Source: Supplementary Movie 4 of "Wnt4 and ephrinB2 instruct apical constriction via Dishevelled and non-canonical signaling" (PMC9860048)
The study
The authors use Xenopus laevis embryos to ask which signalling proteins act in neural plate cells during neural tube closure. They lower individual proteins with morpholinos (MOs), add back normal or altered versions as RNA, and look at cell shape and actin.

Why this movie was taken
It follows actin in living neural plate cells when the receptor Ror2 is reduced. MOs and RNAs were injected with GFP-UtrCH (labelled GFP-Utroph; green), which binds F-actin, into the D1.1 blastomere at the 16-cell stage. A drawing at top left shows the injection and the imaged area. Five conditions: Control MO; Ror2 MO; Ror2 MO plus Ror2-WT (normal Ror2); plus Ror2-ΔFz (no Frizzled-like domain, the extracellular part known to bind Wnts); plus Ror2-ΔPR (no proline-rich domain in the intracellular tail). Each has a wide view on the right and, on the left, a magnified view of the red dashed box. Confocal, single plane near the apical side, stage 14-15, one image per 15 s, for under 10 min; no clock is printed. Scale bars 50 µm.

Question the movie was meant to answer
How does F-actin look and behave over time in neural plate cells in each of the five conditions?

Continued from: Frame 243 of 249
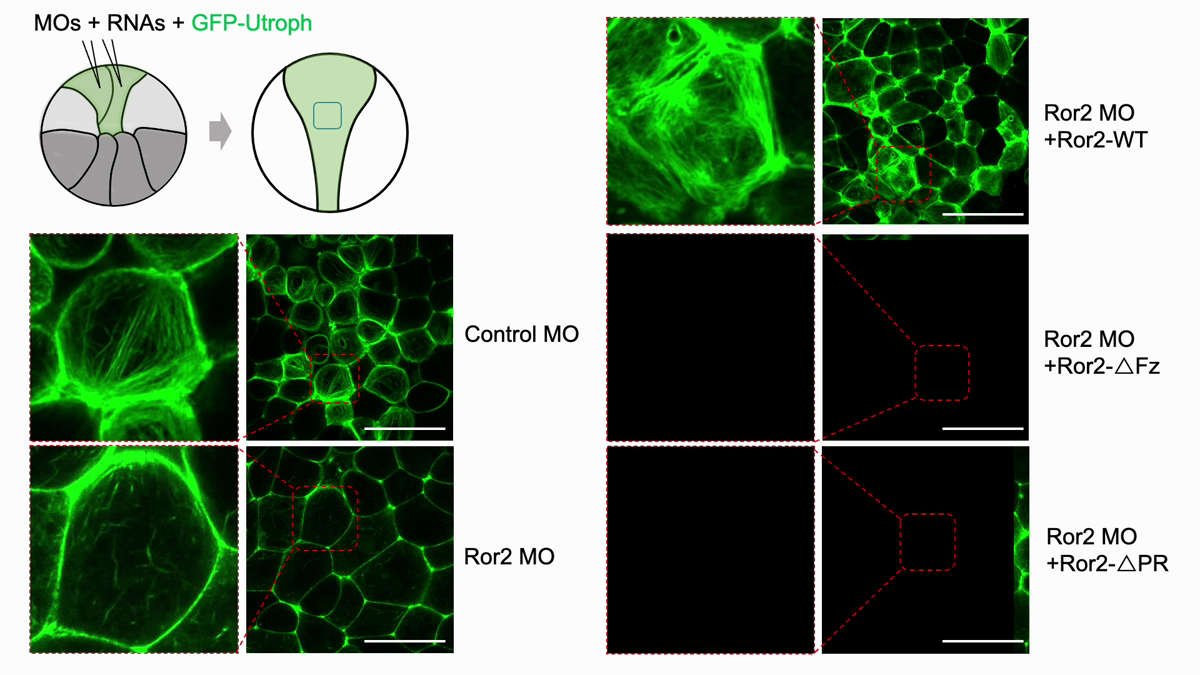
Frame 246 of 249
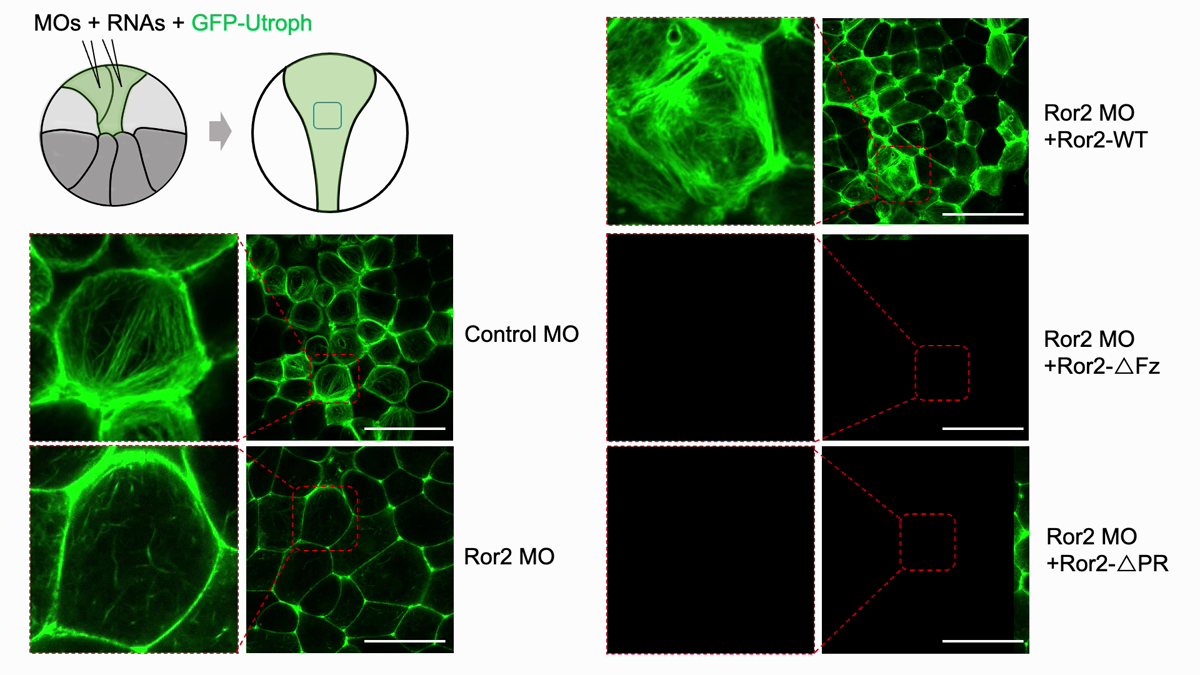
The control cell rearranges the inside of its spanning array while keeping its ends attached, and this is the only visible change. In probably one 15 s image, the few heavier central bundles resolve into several finer, roughly parallel strands, and small gaps open between them and the neighbouring fan. The strands keep their direction and still run down to the thick junctional actin, and the apical outline stays the same size. Crosslinks releasing and re-forming, or filaments sliding past each other, could split bundles this way without loss of anchorage, though a slight focus change could also separate the strands. This is probably a replayed image, so it adds no independent evidence.

The Ror2-depleted cell's short, curved filaments and the Ror2-WT mesh keep their positions, probably because those panels are holding one image, so this does not show that their actin is stable. The ΔFz and ΔPR recordings remain ended.

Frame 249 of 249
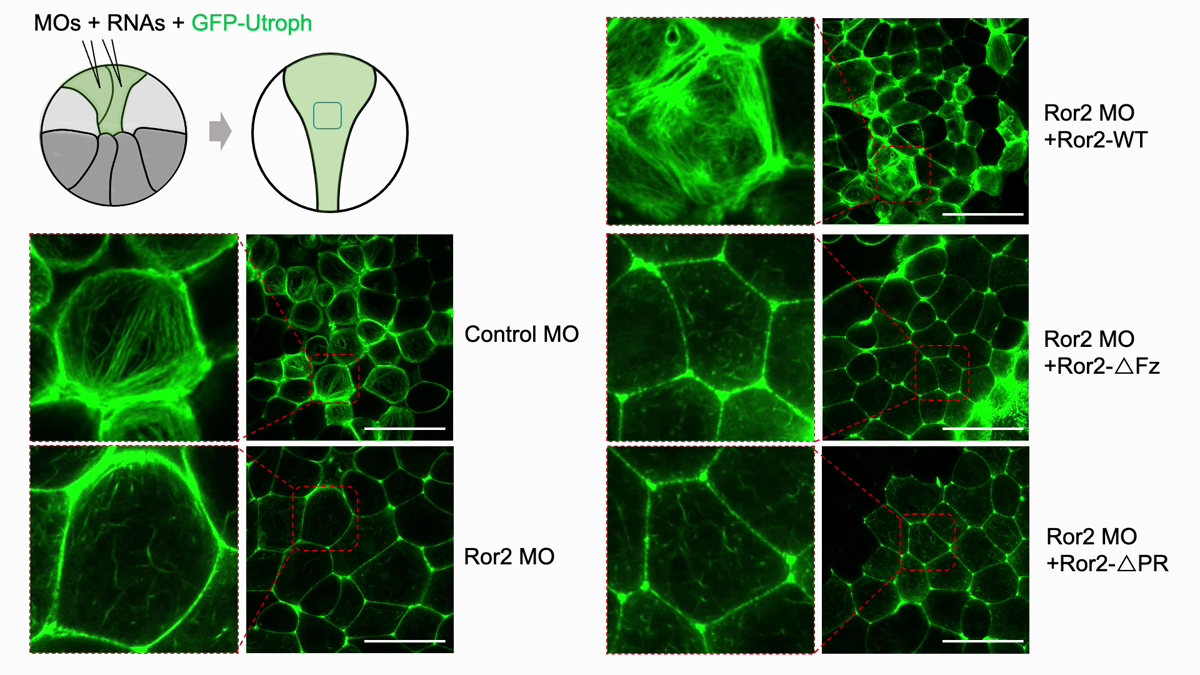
The ΔFz and ΔPR cells have not rebuilt their actin. Both recordings have almost certainly looped to their first images, like the other three, so this is a return to a known state. They again show thin, beaded junctions, bright vertices and sparse, curved medial filaments that are not joined into an array across the apex. The Ror2-WT mesh shifts only in fine strands, in what is probably one replayed image, and the control bundles and Ror2-depleted filaments do not change.

With all five conditions visible again, the contrast holds: control and Ror2-WT cells have medial actin linked to thick junctional cables, whereas depleted, ΔFz and ΔPR cells assemble filaments, some lasting for minutes, but do not build them into an anchored network. Ror2 therefore probably promotes bundling and anchorage of apical actin through both its extracellular Frizzled-like region and its intracellular tail. How that extracellular region receives Wnt is less certain: structural work finds that it lacks the lipid-binding pocket of Frizzled receptors, though WNT5A signalling needs it (PMC11219042). Because no magnified apex clearly shrank, the link to apical constriction remains an inference, and myosin, tension and receptor levels were not shown.

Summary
Neural plate cells can narrow their apices when myosin pulls on F-actin anchored at junctions, which helps bend the plate. Each 15 s image lasts about six movie frames, giving 7.75 min of control, 7.5 of Ror2-WT, 9.5 of Ror2-depleted and 9.75 of ΔFz and ΔPR. From the start, control and Ror2-WT cells have dense medial actin joined to thick junctional cables, whereas the others have thin junctions and sparse, curved filaments.

The control cell's thick bundles loosen into a finer fan by 2.5 min (frame 61), regroup by 4.5 min (110), thin partly by 5.5 min (134) and refill by about 7 min (164), staying anchored. Its broadest cable loses about 60% of its signal while the field dims by about a third, so focus or bleaching explains only part of that. In Ror2-WT, dense patches beside junctions spread into a more even mesh; one focus is dense at 3.5–4.5 min (85–110) and disperses by 5.5 min. The Ror2-depleted cell keeps a winding filament throughout and the ΔPR cell keeps branched threads for minutes; neither forms a spanning array. The ΔFz field drifts by about 10 µm. Depleted, ΔFz and ΔPR apical areas stay within about 5% and the control's width within about 3%; the Ror2-WT outline is too blurred to measure well. Later blank panels and returns to earlier patterns are recording ends and loops.

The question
The movie answers this partly. It is clear on organisation: control cells keep an anchored, remodelling array, and Ror2 depletion leaves sparse, unlinked filaments. Ror2-WT restores dense actin, though unevenly between cells; ΔFz and ΔPR do not. Frames 1 and 110 show all five conditions. From one image to the next, sparse actin changes more (pattern correlation about 0.7–0.8, against 0.9 or more in control and Ror2-WT), partly because its signal is weak. Over 4 min the depleted and ΔPR patterns persist at least as well as the control's. The defect is therefore better described as lost bundling and anchorage than as generally faster turnover.

Both domains seem needed, provided the mutant receptors are expressed and localise properly. The movie does not measure filament turnover, tension, myosin or receptor levels, and it magnifies only one field per condition.

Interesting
1. A winding, forked filament lasts all 9.5 min in the Ror2-depleted cell, while a ΔFz rod forms at about 6 min, swings back and forth (187–194) and breaks up by about 9 min (213–219). Long life does not require visible anchorage at both ends. Sure of the persistence, moderately sure of slackness. Photobleaching recovery with labelled myosin, plus laser cuts compared with control bundles, would test this.

2. ΔPR fails here although in mouse fibroblasts ROR2 without its intracellular region can still signal (PMC11219042). The tail may matter specifically for apical actin, or ΔPR may be poorly expressed or mislocalised. Low confidence from one field. Tagged receptors at matched levels, scored for both actin and pathway activity, would help.

3. The rescued cell has a curved, patchy mesh rather than this control's straighter fan, but the control cell in the study's ephrinB2 movie also has a curved, patchy mesh. Cell-to-cell variation is therefore a simpler explanation than receptor dose. Fairly low confidence. Scoring filament alignment and apical area across many control and rescued cells would settle it.

